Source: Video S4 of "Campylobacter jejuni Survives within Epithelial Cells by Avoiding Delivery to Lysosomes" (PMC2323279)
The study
The authors infect cultured epithelial cells and macrophages with the bacterium C. jejuni (wild-type strain 81-176) and ask how it enters, which host compartments it meets, and what becomes of it inside.

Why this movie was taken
It is part of the work on whether lipid rafts or caveolae are involved in entry. Cos-1 cells (monkey kidney epithelial line) were transfected to express flotillin-1-GFP, a fluorescent marker associated with these membrane domains, and filmed live on an inverted fluorescence microscope during infection at about 100 bacteria per cell. For live imaging the bacteria were labelled with the red dye PKH26, and some movies were merged in two colours. The frames here are a single greyscale panel, probably the GFP channel alone; whether bacteria are visible is not stated. There are 35 frames; the time between frames, time after infection and scale are not given, and no clock or scale bar is seen.

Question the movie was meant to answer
Where is flotillin-1-GFP in living cells during C. jejuni infection, and does its distribution change over time?

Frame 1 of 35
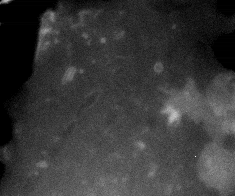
A Cos-1 cell, a flat kidney epithelial cell, is carrying flotillin-1-GFP on its membranes as it meets *C. jejuni*. Flotillin-1 has no transmembrane span. From other work, it attaches to the cytoplasmic face of membranes through a fatty-acyl anchor and a membrane-binding domain, and assembles with flotillin-2 into cholesterol-rich patches. These lie on the plasma membrane and on late and recycling endosomes, and flotillin cycles between them. They are distinct from caveolae, which are built by caveolin and cavins [PMC4194039]. The experiment asks whether these domains gather where bacteria enter, or later surround the bacterial compartment.

At this moment the marker occupies several pools. A dim haze fills the spread cell, probably surface membrane plus unresolved or out-of-focus protein. Against it stand scattered puncta and a small rounded body with a slightly brighter rim, as expected if flotillin coats a vesicle's membrane. Flotillin is also concentrated along one straight cell margin, perhaps in a ruffle or fold, and in a bright cluster beside thicker, rounded lobes, where depth alone could add signal. One elongated body is roughly rod-shaped, but the companion two-colour movie of this same cell shows no labelled bacterium in it or at the margin, so it is more probably a tubular endosome. A single frame cannot show which structures move or whether infection has altered them.

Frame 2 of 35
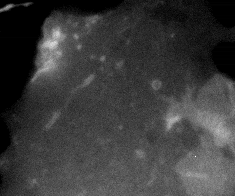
The flotillin-bearing compartments keep remodelling while the cell margin folds or thickens. Cell edges and many puncta shift together, which is probably drift of cell or stage, but the round vesicle and a few puncta move inward about twice as far, so some transport is real. Near where the elongated body lay, two tapered segments are now joined by a faint thread. The simplest reading is that one endosome was drawn out into a tubule, probably by motors pulling along microtubules, and may be about to divide. The gap between frames is unknown, however, so two separate carriers remain possible. This stretching makes a rigid, bacterium-shaped compartment unlikely.

The round vesicle now shows a clear rim around a dimmer lumen, supporting flotillin on its limiting membrane, although sharper focus could contribute. At the corner, the marker brightens several-fold into broad patches and a ridge, probably because ruffled membrane is stacking up. Local flotillin recruitment is possible. In the companion two-colour movie of this cell, no labelled bacterium is in focus at the corner yet; one faint rod lies over the flat region with no flotillin around it. The ruffle therefore begins before any bacterium is seen there.

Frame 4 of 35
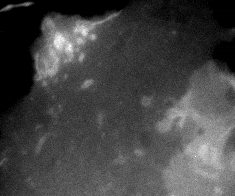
A bacterium comes to lie in the cell's ruffling corner, among folds rich in flotillin-1-GFP. The companion two-colour movie shows the labelled rod there in the intermediate frame, on a bright strip of folded membrane, and now slightly deeper, on the inner rim of a loop. Flotillin around it is well above its surroundings, but so it is across the whole ruffle, so stacked membrane may explain this without recruitment to the bacterium. Because the corner was folding before the rod appeared, this movie does not show that the rod caused the ruffle, although *C. jejuni* does provoke ruffling in HeLa cells [PMC3880046].

The ridge has given way to the loop, while a straight fold appears along the adjoining edge and several compact flotillin-positive bodies lie just inside. This fits actin-driven ruffles collapsing into cups, perhaps forming macropinosomes or enclosing the bacterium, but no closure is visible. The arched membrane by the thicker lobes also reshapes, so remodelling is not confined to one site.

The thread between the elongated bodies disappears; a slender body persists deeper and a short oval lies near the other's place, neither carrying bacterial label. The round vesicle travels inward while a nearby punctum stays almost still, so it is transported, perhaps along microtubules.

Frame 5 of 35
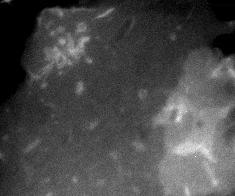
The cell flattens its ruffled corner: the heaped folds give way to a broad, dim sheet with a thin flotillin-rich edge, which reaches slightly farther out. Flotillin now lies farther back, in a cluster of short tubules or folds and several ring-shaped bodies with dim lumens. This fits actin-driven ruffles moving rearward and collapsing while new lamella spreads in front. The bacterium, seen in the companion two-colour movie, has moved back too and lies obliquely at the deeper side of this cluster, outside the clear rings. A second, blurred bacterial signal overlaps the cluster in this frame, probably a bacterium passing above focus, so a flotillin coat cannot be judged here.

The empty rings may be macropinosomes, but their closure was not seen, and existing endosomes exposed as the overlying folds thinned would look the same. Lower brightness here need not mean lost flotillin.

Over the thicker lobes, a new arched ridge appears, probably another ruffle, so membrane folding continues elsewhere. The round vesicle's rim is clear again, supporting defocus as the reason it blurred. The oval and slender bodies appear to pivot with little travel, as tethered endosomes might.

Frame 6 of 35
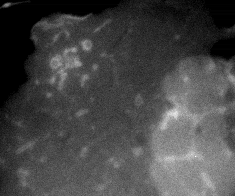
The ruffled corner draws inward, and its flotillin-rich folds resolve into separate vesicles, with the bacterium just behind them. The companion two-colour movie places the rod along the deeper end of a short flotillin-positive tubule, where the marker is about one and a half times its surroundings. The bacterium has moved inward with the collapsing folds, which suggests it is being taken in, though sealing is not visible. The tangle behind the edge thins, leaving two clear rings with dim lumens, neither holding a bacterium. The ring nearest the edge moves inward beyond the shift shared by most puncta, probably with retreating cortex or rearward actin flow. Its intact outline strengthens the macropinosome reading, although pre-existing endosomes remain possible. Meanwhile the margin crumples into a new wavy ridge, so last frame's spread sheet was brief; these look like cycles of protrusion and folding.

The thicker lobes spread outward along their border with the flat region, while the arch flattens and the loop above it becomes an oblique ridge. Flotillin-1-GFP again brightens where membrane folds, so overlap may explain it without recruitment. The oval body, which carries no bacterial label, rotates and moves deeper, beyond the pivoting in place noted earlier.

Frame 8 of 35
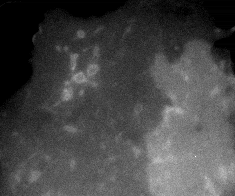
The cell carries the bacterium and its flotillin-rich vesicles inward from the corner as the ruffles there subside. In the companion two-colour movie the rod lies first at the deeper end of a chain of tubules and a ring, then against the flank of a bright body that trails a thin tail. Flotillin there is about one and a half times the surroundings, so the bacterium is keeping company with flotillin membrane after the ruffle has gone. A closed compartment around it is not yet resolved.

The folded edge is nearly gone by the middle of the interval, leaving a dim, thin lamella with small curls at its side, so the bright margin was probably stacked membrane rather than a stable flotillin domain. The two bacterium-free rings most likely move together and deeper, keeping their labelled rims. This points to sealed compartments, perhaps maturing macropinosomes, carried by rearward flow or dynein. Tethering, fusion or tubulation could align them with the tubules, but crowding below the resolution limit would look similar, and no fusion is visible.

The unlabelled oval body swings round while moving farther inward, now clearly more than pivoting in place. The thicker region loses its transverse ridge and pushes blunt lobes across the flat region. It may be an overlapping lamella or neighbouring cell.

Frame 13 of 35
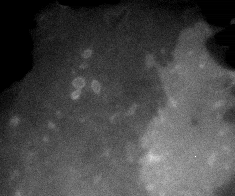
The cell now holds the bacterium in a small, flotillin-rimmed oval, separate from two bacterium-free rings. In the companion two-colour movie the rod lies in this oval from the second step of the interval. In its first frames there the oval's long axis follows the rod's, so the membrane probably fits tightly. The oval first runs deeper than the rings, then comes back by more than a bacterial length and abuts the larger one. Reversals like this suit microtubule transport by opposing motors.

The two rings draw apart with a faint bridge between them, close up, separate, touch again and part. Their outlines persist with no clear enlargement, so these contacts look like tethering or brief collisions rather than fusion, though small exchanges would go unseen. In *Shigella*-infected cells, too, macropinosomes without bacteria lie around a tight bacterial vacuole and can touch it [PMC4868309].

The tubules and small bodies around them mostly disappear, and the tail is gone. They may have retracted, pinched off or left focus. Another rimmed oval, without bacterial label, lies nearer the edge.

The corner ruffles briefly and subsides, so its activity is episodic. The thicker region loses its ridge and upper side lobe but bulges lower down, while a cell-free gap widens along its outer side.

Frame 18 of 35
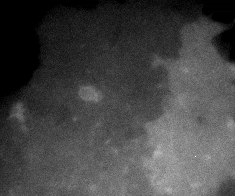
The bacterium's compartment most likely fuses with the larger ring. In the first step the small oval vanishes as a separate outline, and the companion two-colour movie now shows the rod inside the ring, which has become wider and brighter. Through the following frames the rod turns to new angles within the ring while travelling with it, as expected inside a roomy vacuole. A rod merely lying over the ring would probably not stay with it. In *Salmonella*-infected cells, macropinosomes likewise fuse with the early bacterial compartment [PMC7485983].

The neighbouring bacterium-free oval then closes in, and the body from nearer the edge moves inward to join the chain. By the end, one compact oval occupies their place, with the bacterium in its larger part. A second fusion may be under way. But signal now fills the interior rather than leaving it dim, so vesicles stacked in depth, slightly out of focus, remain possible.

Near the side margin, a small flotillin patch spreads, then narrows along the edge, perhaps a local ruffle. The corner ruffles once and flattens within a frame. The brighter region's lower lobes draw back.

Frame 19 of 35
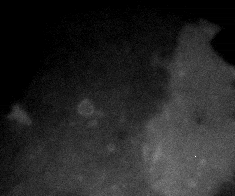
The cell carries its bacterial vacuole deeper by slightly more than a bacterial length, and the compact body resolves into one large ring with two fainter bodies beside it. The companion two-colour movie shows the rod inside this ring. A punctum farther inside and the dark spot in the brighter region barely move, so drift cannot explain the shift; dynein-driven transport probably does. The ring is roughly a quarter wider than before its neighbour joined it, and that neighbour's bright outline is gone. This favours a second fusion that added membrane to the vacuole. The two faint bodies could be remnants, or the former neighbours seen out of focus, so simple overlap in the last frame is not excluded.

At the side margin, the flotillin patch compacts into a wedge, as a small ruffle folding would.

Flotillin signal falls across both the flat and brighter regions in this single step, after staying steady before it, while the bacterium's own label does not fall with it. That is an acquisition or display change, or possibly a focus change, rather than gradual bleaching or lost flotillin. The corner's apparent retreat is therefore probably thin lamella falling below detection.

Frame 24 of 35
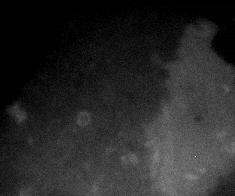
The cell keeps the bacterium in its flotillin-rimmed vacuole and moves it slowly deeper. In the companion two-colour movie the rod stays within the ring in every frame but points a different way each time, so it turns inside a roomy lumen, by its own motility or by being jostled. When the ring becomes oval its long axis sometimes matches the rod's, suggesting that the bacterium then presses on the membrane. The vacuole wavers sideways yet makes net inward progress while the dark spot in the brighter region stays in place. Short dynein runs against tethers or opposing kinesins could explain this. The faint companions drop away early and the lumen clears, leaving a single vacuole. It ends slightly narrower, as an endosome losing fluid and membrane would, but focus could contribute.

A second labelled bacterium lies at the brighter region's border without a flotillin ring, so the marker does not surround every bacterium; whether that one is inside a cell is unknown.

Near the brighter region, another flotillin-positive compartment appears, first elongated, then ring-like, then two-lobed and farther outward. If these are one body, it is bending or dividing; neighbouring endosomes passing through focus could look the same.

The wedge at the side margin persists, suggesting a more stable fold than a passing ruffle.

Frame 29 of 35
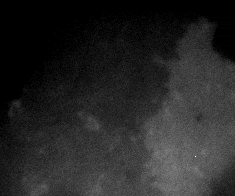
The bacterium appears to shape its vacuole while the cell carries it slightly deeper. The ring goes from round to a tilted oval, becomes irregular with a small knob, then rounds up and blurs, and in the last step turns slender. The companion two-colour movie shows the rod inside throughout. In the most elongated frames the vacuole's long axis lies along the rod's, almost exactly so at the end. A stiff rod stretching a membrane that now has little slack would do this. In macrophages, macropinosomes shrink by losing ions and water, which eases budding of vesicles from them [PMC9203271]; a similar loss of volume here would leave less slack, but was not measured.

The slender body has a faint tail pointing back toward the edge. A separate punctum lay on that side one frame earlier, so a small endosome may have docked, or a tubule may have been pulled out behind the vacuole.

The side-margin wedge opens into a thin loop around a dim centre, so it was less stable than I suggested. A ruffle curling into a cup is plausible, though closure is not visible and no bacterial label lies in it. The two-lobed compartment is lost from view, while flotillin-positive bodies appear deeper in the cell.

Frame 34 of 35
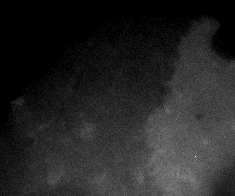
The cell keeps the bacterium in its flotillin-rimmed vacuole, which rounds up again at once after the slender phase. The companion two-colour movie shows the rod still inside and turning. When the vacuole elongates once more it again lies along the rod, and in the last frame it is rounder with the rod across it, so the bacterium still sets the shape at times. The former tail separates as a small punctum that swings partly around the vacuole, meets it when it elongates, and parts by the end. This corrects my suggestion of a tubule drawn out behind: a small endosome tethered to the vacuole, or repeatedly touching it, fits better, and no fusion is visible. Inward progress has become slight and back-and-forth, while a ring-like body deeper in the cell moves modestly outward, as expected of bidirectional microtubule transport.

The vacuole's rim stands out less than it did earlier although the haze around it keeps its level, so flotillin membrane may be leaving it, or it may be drifting out of focus.

At the side margin, the loop collapses back into a wedge, so it was probably a ruffle that folded rather than a cup that sealed. Just inside, another compartment moves inward and alternately lengthens and shortens. It is briefly rod-like but carries no bacterial label, so it is an endosome rather than a bacterial vacuole.

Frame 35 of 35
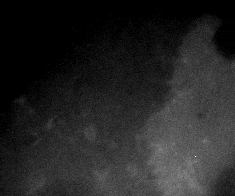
The cell still holds the bacterium in a flotillin-rimmed vacuole at the end, now a compact oval with a clearer rim around a slightly dimmer lumen; the companion two-colour movie shows the rod inside it. Its inward step is only about a quarter of a bacterial length, so little transport is evident. The neighbouring punctum fades almost to background, probably through defocus or separation, and nothing shows it fusing with the vacuole.

The compartment inside the side margin, which holds no bacterium, moves inward and turns more upright, beyond the slight common shift, while a thin streak appears nearer the edge. A motor-pulled endosome leaving a tubule behind is possible, but two separate carriers would look the same. The marginal wedge shrinks, so that edge remains active, while the brighter region's border hardly changes.

Across the movie, flotillin-1-GFP goes from the corner folds where the bacterium first appeared to the membrane of the vacuole that carries it inward. The marker thus follows the bacterium from the surface into the cell. Whether infection recruited extra flotillin, or the vacuole simply inherited it from the ruffle and from the vesicles that probably fused with it, cannot be told without an uninfected cell.

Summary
Flotillin-1 attaches to the inner face of membranes, so its GFP fusion reports surface folds and vesicle rims. Times are frame numbers, because no interval is given. Bacteria are placed from the companion two-colour movie (Video S3), which shows the same cell in the same frames. One corner of the Cos-1 cell begins to ruffle by frame 2, and a labelled *C. jejuni* lies among its flotillin-rich folds in frames 3–4. In frames 5–8 the folds collapse; the bacterium moves inward beside flotillin tubules, with two bacterium-free rings nearby. By frames 10–13 the bacterium occupies a small, tight, flotillin-rimmed oval. At frame 14 this oval has merged with the larger ring, and the bacterium is inside it. A second vesicle probably joins in frames 17–19, leaving a ring about one third wider than before the first merger. From frame 14 to frame 35 the bacterium stays in this vacuole as it moves back and forth and, overall, about four bacterial lengths. The vacuole narrows after frame 19, its rim fades, and it often elongates along the rod. The side margin folds repeatedly, and a brighter region, perhaps a neighbouring cell, spreads early. Flotillin signal drops in one step at frame 19, which is an acquisition, display or focus change rather than gradual bleaching.

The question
Flotillin-1-GFP lies in a diffuse haze, in margin folds, and on puncta, tubules and vesicle rims. The greyscale panel alone shows that this changes: corner folds dominate in frames 2–4, separate rims by frame 13, and one ring in frames 19–35. Set beside the two-colour movie, it shows that the marker surrounds an entering bacterium: it is on the folds where the bacterium is first seen, is about 1.5 times the local surroundings at the bacterium in frames 6–13, and rims its vacuole to the end. The movie does not show that flotillin is needed for entry or is specifically recruited. The corner was ruffling before a bacterium was seen there, stacked membrane also brightens, empty vesicles carry the marker too, and a second bacterium beside the brighter region has no flotillin ring. No uninfected cell is shown. Flotillin marks non-caveolar domains [PMC4194039], so this says nothing direct about caveolae; later work found *C. jejuni* entry into HeLa cells independent of caveolin-1 [PMC3880046].

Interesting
First, the tight bacterial compartment appears to fuse with a larger, bacterium-free vesicle (frames 13–14), and probably with another (frames 17–19). Confidence is fairly high for the first, because the oval vanishes, the ring widens and the rod then travels and turns inside it, and moderate for the second. *Salmonella* compartments fuse with infection-associated macropinosomes [PMC7485983], whereas *Shigella* vacuoles are contacted by them [PMC4868309]. Fluorescent dextran taken up during ruffling, followed in three dimensions, would show whether fluid from the ring reaches the bacterium.

Second, the vacuole narrows and its rim signal falls by roughly half between frames 19 and 35 while the surrounding haze stays level. It may be losing flotillin membrane, as a maturing endosome would. Confidence is moderate, since it may also drift out of focus. A general membrane marker beside flotillin, with optical sections, would separate flotillin loss from membrane loss and focus.

Third, the ruffle starts before the bacterium is visible at the corner. Either contact began out of focus, or the bacterium entered through ruffling already under way. Confidence in the order seen is fair, but low in the cause. Faster two-colour imaging through the full depth, with uninfected cells filmed alongside, would decide.

